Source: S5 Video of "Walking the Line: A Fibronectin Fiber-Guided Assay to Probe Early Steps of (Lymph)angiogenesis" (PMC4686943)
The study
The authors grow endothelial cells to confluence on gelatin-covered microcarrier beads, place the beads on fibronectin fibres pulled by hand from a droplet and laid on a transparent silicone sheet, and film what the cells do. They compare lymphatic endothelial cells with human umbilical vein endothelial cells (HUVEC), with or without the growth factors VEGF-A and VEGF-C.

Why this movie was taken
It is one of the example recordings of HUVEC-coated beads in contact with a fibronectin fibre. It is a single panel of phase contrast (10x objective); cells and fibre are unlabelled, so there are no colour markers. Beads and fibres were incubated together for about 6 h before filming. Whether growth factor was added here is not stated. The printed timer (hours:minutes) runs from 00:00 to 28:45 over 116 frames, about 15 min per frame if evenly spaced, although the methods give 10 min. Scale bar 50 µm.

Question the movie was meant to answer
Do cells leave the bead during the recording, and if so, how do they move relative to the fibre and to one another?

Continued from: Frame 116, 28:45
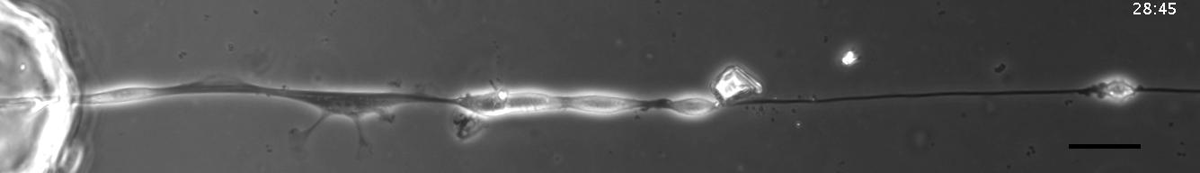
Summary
Endothelial cells leave a monolayer by gripping new matrix and contracting their rear free of the old. Here a fibronectin fibre, probably bound through integrins, gives bead-borne HUVEC one preferred axis. The fibre was bare at 00:00. A first cell left by 04:30 and a second followed from 07:30, each alone. A third moved out from 12:00, and by 17:45 it led a loose file with the fourth and fifth. A sixth stretched from the bead onto the fibre from 17:15, let go of the bead by 19:45 and was migrating by 21:45. A seventh was free by 25:00, and an eighth was probably emerging at 28:30. Other cells entered from the far end, so traffic became two-way. After head-on meetings, cells stalled, adhered for hours, reversed (13:30–14:30, 26:45–27:30) or overlapped and probably passed (15:30–17:45), so contact-inhibited locomotion is only one outcome. When crowded, cells spread onto the silicone and usually withdrew. One cell probably died from 21:00. Another divided at 25:45–26:15, and its daughters dispersed along the fibre by 28:30.

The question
Yes, cells leave the bead: seven did during the recording. This part is answered clearly by the bare fibre at 00:00 and the occupied fibre at 14:30, 19:15 and 25:15. They move along the fibre, mostly as spindles at roughly 40–180 µm/h, with pauses, reversals and side lamellae (fan at 28:15, branches at 28:45). How they move relative to one another is only partly answered. The first two travelled singly; the next three formed a file whose spacing stretched and shrank (17:45–20:45), and clean fibre opened between two of them by 18:30. The authors call pairs of varying spacing collective (S10 Video legend), so such a file may count as collective outgrowth, but unlabelled junctions and overlapping bodies leave junction-linked chain migration unproven and several identities uncertain. One movie cannot show a growth-factor or cell-type effect.

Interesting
1. Living cells appear to tow dead-cell remnants. The fifth cell's cargo swung across the fibre yet kept to its rear (20:00–20:45), and another cell towed a collapsed neighbour (24:15–25:15). HUVEC in two sibling recordings (S3 and S8 Videos) also move with rounded bodies attached, so this is not a single accident. Towing is nearly certain; its basis is unknown. It could be residual junctions or early engulfment. Annexin V, membrane dyes and VE-cadherin imaging would distinguish these.

2. Division was followed by dispersal in opposite directions (26:00–28:30). The fibre may align the spindle, and sister contact inhibition may set polarity, so division could supply migrants as well as exit. The division is convincing, but it is a single event. Label nuclei and tubulin, and compare division angles on fibres and flat fibronectin.

3. Letting go may limit exit. The sixth cell probably stayed tethered to the bead for about 2.5 h (17:15–19:45) and the seventh was held by a side process for about an hour (23:45–25:00); each became compact on the fibre once the tether vanished. The tether could be held by junctions with bead neighbours or by matrix adhesions. The sixth cell's tether is inferred, because its body was flat and hard to see. Imaging VE-cadherin and paxillin, with myosin or calpain inhibition, would test which release sets the time of exit.

